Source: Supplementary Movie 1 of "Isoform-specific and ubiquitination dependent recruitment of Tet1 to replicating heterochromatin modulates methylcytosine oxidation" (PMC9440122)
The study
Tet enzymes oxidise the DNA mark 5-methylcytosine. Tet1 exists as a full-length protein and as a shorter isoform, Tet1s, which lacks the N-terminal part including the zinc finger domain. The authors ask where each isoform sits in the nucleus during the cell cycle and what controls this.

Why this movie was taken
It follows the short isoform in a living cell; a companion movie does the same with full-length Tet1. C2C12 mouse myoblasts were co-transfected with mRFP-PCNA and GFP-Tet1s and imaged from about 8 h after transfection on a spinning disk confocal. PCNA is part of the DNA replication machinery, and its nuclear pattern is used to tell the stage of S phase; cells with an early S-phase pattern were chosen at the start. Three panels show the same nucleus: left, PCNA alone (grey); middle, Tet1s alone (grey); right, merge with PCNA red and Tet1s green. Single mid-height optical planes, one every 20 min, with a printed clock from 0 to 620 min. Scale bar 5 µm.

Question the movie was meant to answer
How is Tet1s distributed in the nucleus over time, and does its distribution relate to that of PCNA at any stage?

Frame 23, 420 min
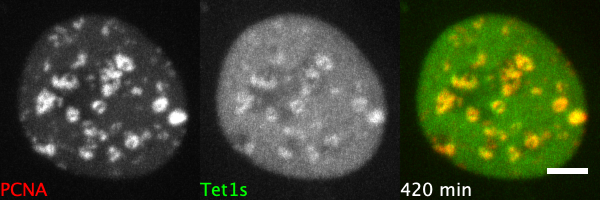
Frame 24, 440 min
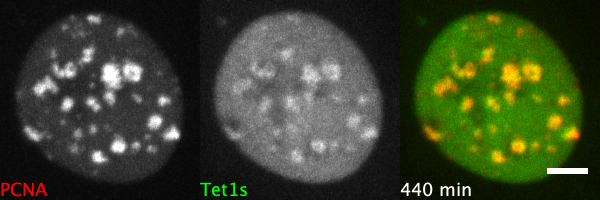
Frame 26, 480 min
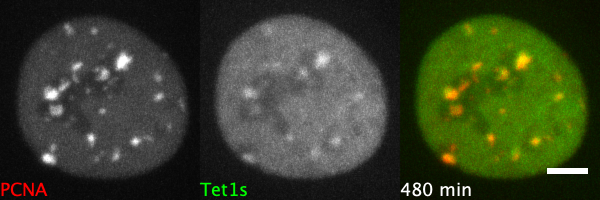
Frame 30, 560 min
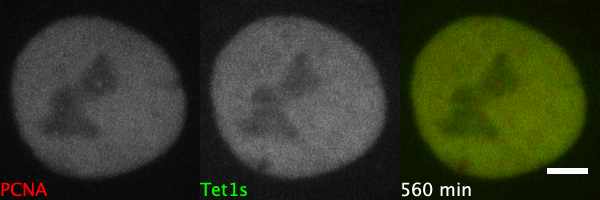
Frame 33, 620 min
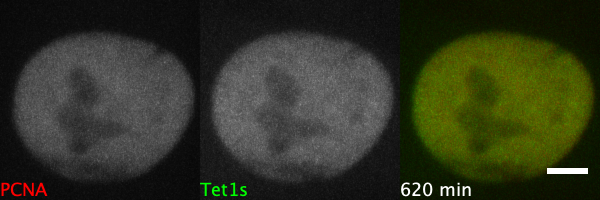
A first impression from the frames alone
Tet1s leaves before the replication clamps do at the end of S phase. At 480 min Tet1s marks several PCNA sites. At 500 it is clear at only two, although other PCNA foci are still bright, and at 520 it is undetectable at three bright PCNA foci that fade only at 540-560. Two of these foci seem to trace back to sites with a modest Tet1s excess at 480. Tet1s binding may therefore depend on a short-lived substrate or partner (for example hemimethylated DNA with UHRF1, or a late-S histone state) that runs out before PCNA is unloaded. Alternatively, a nucleus-wide change at the end of S phase, such as modification or loss of a partner, could release Tet1s everywhere at once. The movie cannot separate these.

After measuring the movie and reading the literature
Last bright replication sites mostly lack Tet1s
In one filmed mouse cell, most of the final sites still bright with the DNA-replication clamp PCNA (7 of 9 foci in the last two informative frames) no longer showed the short form of Tet1, whereas almost all equally bright foci shortly before did; whether Tet1s left those sites or never joined them is not settled.

First, what could not be shown. To say that Tet1s leaves a replication site before PCNA, the same piece of chromatin must be followed across 480-500 min. This movie has one cell, one plane, 20 min steps and no DNA or satellite marker, and local registration is good to only 3-4 pixels. No second Tet1s movie exists to test repetition. The cause is wholly untested.

What is seen is firm within this cell. Up to 480 min Tet1s is enriched at PCNA foci by 34-39% of its nucleoplasm level; at 500 min this is 9% and at 520 min zero, with PCNA still clearly focal. Among foci of similar brightness and area, none of 33 observations at 400-480 min was Tet1s-poor, against 4 of 6 at 500 and 3 of 3 at 520. With looser limits it is 10 of 88 against 9 of 11, and for small, dimmer foci 3 of 22 against 7 of 8. So a minority of Tet1s-poor foci existed earlier, and a fit to small foci finds many; the change is strong but not all-or-none. Two foci keep Tet1s at 500 min, which argues against bleaching, defocus and an instantaneous nucleus-wide switch.

Release is one explanation. Around site A total Tet1s disappears from 480 to 500 min while total PCNA rises. But within A at 480 min, the lower part already had PCNA with little Tet1s, and PCNA is centred there at 500 min. Of the other two foci at 520 min, one cannot be traced and one gained PCNA without ever showing Tet1s. Replication moving onto chromatin that does not recruit Tet1s is therefore at least as likely (about 0.45 against 0.38).

The paper reports Tet1s at late-S heterochromatin and none in G2; Fig. 2A skips the transition. That PCNA alone does not hold Tet1s agrees with its motif and Uhrf1 results. Its aphidicolin series shows fast loss of Tet1-CD and calls the PCNA loss concomitant; its fixation series shows Tet1s fading while PCNA stays, but as a fixation effect. In egg extracts UHRF1 and DNMT1 leave when replication ends. No paper found in ten searches describes late PCNA foci without Tet1s.

3D imaging every 1-2 min with the paper's major-satellite marker would decide: release predicts Tet1s-negative PCNA on satellite DNA that was positive before; the rival predicts PCNA off it.

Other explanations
1. Different chromatin: the last foci, or the part PCNA has moved onto, never recruit Tet1s. About 0.45. For: C gains PCNA without Tet1s; the Tet1s-poor lower half of A at 480 is where PCNA sits at 500; Tet1s-poor foci occur before 500. Against: D and E, also near the nucleolus, carry Tet1s at 500; it does not by itself require the Tet1s-positive chromatin to empty, although that is expected if Tet1s follows local replication. No satellite or DNA marker to test it.
2. Nucleus-wide release at one instant. About 0.07. For: most foci change within one step. Against: D and E keep T/P 0.17 and 0.21 at 500. A graded change over 20-40 min belongs with release.
3. Small or dim foci below detection. About 0.06. For: fitted small foci are often poor before 500. Against: small and dimmer foci are 3/22 poor before and 7/8 after; A at 500 is as bright as at 480.
4. Focus, bleaching, display or bleed-through. About 0.04. Against: both channels share the plane, Tet1s nucleoplasm falls only 91 to 82 from 480 to 520, merge equals panels, and D and E are positive in the 500 min frame.

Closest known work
PMC9440122 (source, opened). Same: same cells and constructs; Tet1s at late-S heterochromatin, absent in G2, needing replication and Uhrf1 and not the PCNA motif. Differs: no exit order in an unperturbed cell, no mention of PCNA-positive, Tet1s-negative last foci.
PMC7060239 (passages opened), nearest outside: in Xenopus egg extracts DNMT1 and UHRF1 dissociate after replication and maintenance methylation finish. Same: the Uhrf1 pathway leaves chromatin at the end of S. Differs: bulk chromatin, no Tet1s, no order relative to PCNA at single sites.
PMC3307489 (passages opened): Dnmt1/PCNA/UHRF1 complexes are mainly S-phase; fixed, arrested cells, no Tet.
PMC5427934 and PMC3447815: abstracts only.
Left as new: 7 of 9 bright PCNA foci in the last frames of one cell without Tet1s. Ten searches found no such report, which is a limited search.

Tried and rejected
- 'On every bright late site until 480': withdrawn; 10/88 foci with PCNA above 1.0 were already Tet1s-poor.
- Site A as clean proof of release: withdrawn; PCNA moves toward a part that was already Tet1s-poor, and local registration error is 3-4 px. The first attempt at this registration check failed with a code error (end of).
- 'All three 520 min foci lost Tet1s': rejected; A plausible, B ambiguous, C never had it in this plane from 480.
- Pixel slope of Tet1s on PCNA: rejected, shared nucleolar exclusion raises it after S (0.56-0.61).
- Gaussian fits of merged foci D-F: amplitudes absurd, fixed core and ring used.
- Full-length Tet1 movie as a repeat: rejected, no late signal to lose.

